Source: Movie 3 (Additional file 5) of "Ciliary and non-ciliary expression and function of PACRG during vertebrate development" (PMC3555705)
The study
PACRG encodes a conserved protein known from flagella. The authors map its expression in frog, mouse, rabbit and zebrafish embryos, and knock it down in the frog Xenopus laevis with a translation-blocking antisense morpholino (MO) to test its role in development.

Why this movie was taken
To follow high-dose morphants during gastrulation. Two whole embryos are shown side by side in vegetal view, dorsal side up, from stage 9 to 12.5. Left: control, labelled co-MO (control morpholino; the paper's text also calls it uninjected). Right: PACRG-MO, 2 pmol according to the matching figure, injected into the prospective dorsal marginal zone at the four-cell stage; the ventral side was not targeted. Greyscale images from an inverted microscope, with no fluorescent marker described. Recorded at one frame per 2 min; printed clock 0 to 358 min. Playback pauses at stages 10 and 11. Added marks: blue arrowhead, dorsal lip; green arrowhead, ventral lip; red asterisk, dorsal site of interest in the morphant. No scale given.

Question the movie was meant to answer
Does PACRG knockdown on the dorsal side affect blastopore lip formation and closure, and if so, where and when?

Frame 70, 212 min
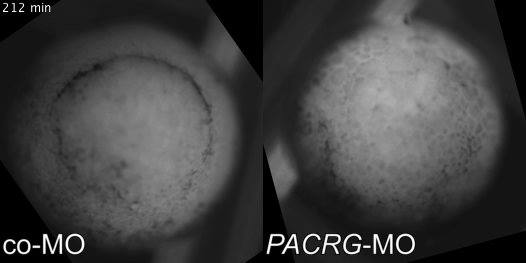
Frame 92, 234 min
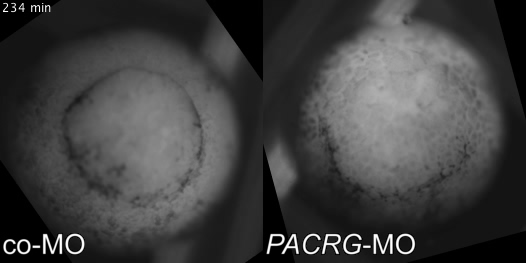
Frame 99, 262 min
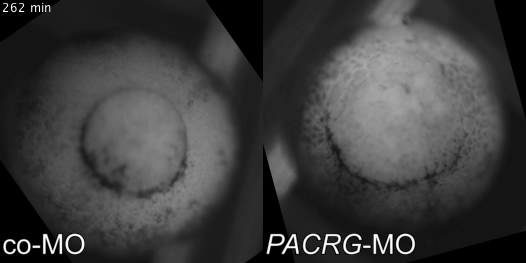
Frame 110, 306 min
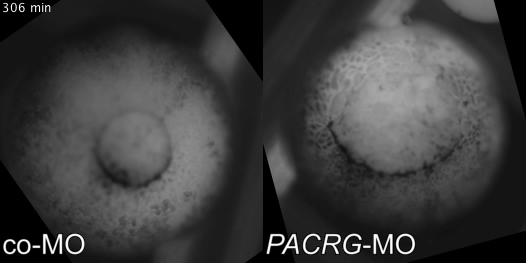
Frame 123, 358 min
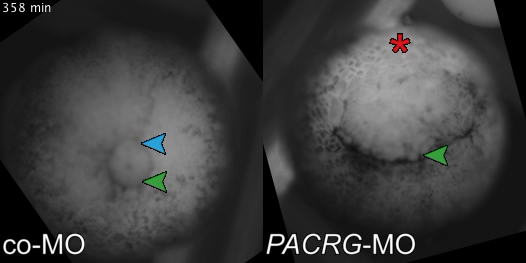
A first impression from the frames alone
Late pigment foci appear dorsal to the lip ends on both flanks, as if lip formation were creeping dorsally. Seen: by 342-358 min pigmented patches lie dorsal to the second node. A short dark streak also appears among the pale-bordered cells dorsal to the first node, which the earlier notes did not report. Normal lip formation spreads dorsal to ventral, so this is the opposite direction. Inference: dorsolateral cells may be very delayed rather than unable to constrict, with the least affected cells recovering first, or mechanical pulling from the nodes may trigger contraction. Patchy cell death or extrusion could look similar.

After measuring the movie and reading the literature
Missing dorsal lip starts late, mainly one side
In one frog embryo said to lack the dorsal rim of its gastrulation opening after PACRG knockdown, two patches of surface cells on the right flank darken and tighten hours late where a later published still shows a dark rim, while the reported streak on the left is brief and looks like a dividing cell.

The limits come first: this is one embryo, no other movie shows gastrulation, and there is no tracer, myosin, depth or cell-death readout. What follows concerns when and where dark, tightening patches appear, not why.

In a normal Xenopus gastrula the blastopore lip starts dorsally and spreads ventrally as surface cells shrink their outer faces and concentrate pigment. The paper injected PACRG morpholino dorsally and wrote that the dorsal lip did not form. The first reader saw late dark foci dorsal to both ends of the ventral lip.

On the right flank the observation holds. Two patches darken and stay dark, after the lip end itself has darkened. In a tracked grid, 7 of 52 right-side sites darkened against 0 of 52 left and 0 of 20 midline, and 0 of 124 in each of two earlier windows. The seven overlapping sites mark the same two patches. Around them the surface shrinks to about 0.67 of its area, against 0.52 at the constricting lip end and about 1.0 in yolk and midline. Against this, small rings centred on the darkest pixels expanded, so shrinkage holds for the neighbourhood but not for every placement; single-cell constriction is not shown.

On the left, the reported streak is one cell that condenses to a spot, turns into a line and fades to baseline within about 25 min, like two other flashes. Division is the likeliest reading. However, a different mark, a thin line just dorsal to the left lip end, does persist, darken and tighten. The left is therefore weaker, not empty.

Figure 7C'' shows the same embryo about an hour after the movie ends, by control blastopore size. A dark arc on the right passes through both patch positions to near the asterisk marking lip absence. The left has dots and a short line but no continuous arc. The text mentions none of this.

So for this embryo "did not form" is too strong: "hours late, and mainly on one side" fits better. Delay itself is known: ventralized embryos form their pigment line about two hours late, symmetrically. What is left as new is one patchy, lopsided case in which the lip extends from its ventral end. The node clearly precedes the patches; the order of the two patches rests on a single frame. Uneven dose, recovery and pulling remain untested. Tracer-matched repeats filmed for two more hours would decide.

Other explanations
1) Passive crowding or pulling by the advancing lip. For: the strip between the patches also shrinks (0.78), and rings on the darkest pixels do not shrink. Against: the patches darken separately from the node, and left pale cells beside an equally dark node keep their area (0.96). About 0.2. 
2) Cell division. Fits the left streak (about 0.8): one cell condenses to a spot, becomes a line and fades, like 2 other flashes, at frames 67 and 110, looked at closely. Against for R1 and R2: both persist for several frames to the end. 
3) Death or extrusion. Right: no debris and the patches fall on the later arc, about 0.05. Left streak: a brief extrusion cannot be excluded. No death stain exists. 
4) Pigmented cells rolling in over the limb. Against: tracked material darkens as it moves only about 7-10 px. About 0.07. 
5) Focus or display change. Against: stable sharpness, flat yolk and midline, 0 hits in 2 earlier windows. Below 0.03.

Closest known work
Nearest opened: PMC9064293. Ventralized Xenopus embryos form the blastopore pigment line and bottle cells late, usually at control stage 10.5, two hours after gastrulation begins, and close symmetrically. Same: the lip can be delayed rather than lost. Left as new: one patchy, mainly one-sided case after dorsal PACRG morpholino, appearing dorsal to an existing ventral lip. PMC526375 (opened): XCEP2 morpholino delays blastopore closure; no such foci in the passages read. PMC5896886 (abstract only): tension around the blastopore, relevant to pulling. PMC3555705 (source, opened): same embryo, opposite wording. Searches found no ventral-to-dorsal lip spread after dorsal knockdown, but cover only titles and abstracts of openly licensed papers.

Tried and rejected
The symmetrical reading based on the left streak: rejected; a strictly right-only reading is also too strong because of the thin left line. Focus change and pause frames: rejected. The single-ring areas of a check were replaced by the multi-ring medians of a check. An automatic search for transient flashes mixed flashes with drifting cell borders (178 events), so its count is unused. The fixed-site darkening map was largely drift on the left, apart from (345,101). The automatic control-diameter fit failed at 180 min and from about 306 min; only 234-290 min was used for dating.

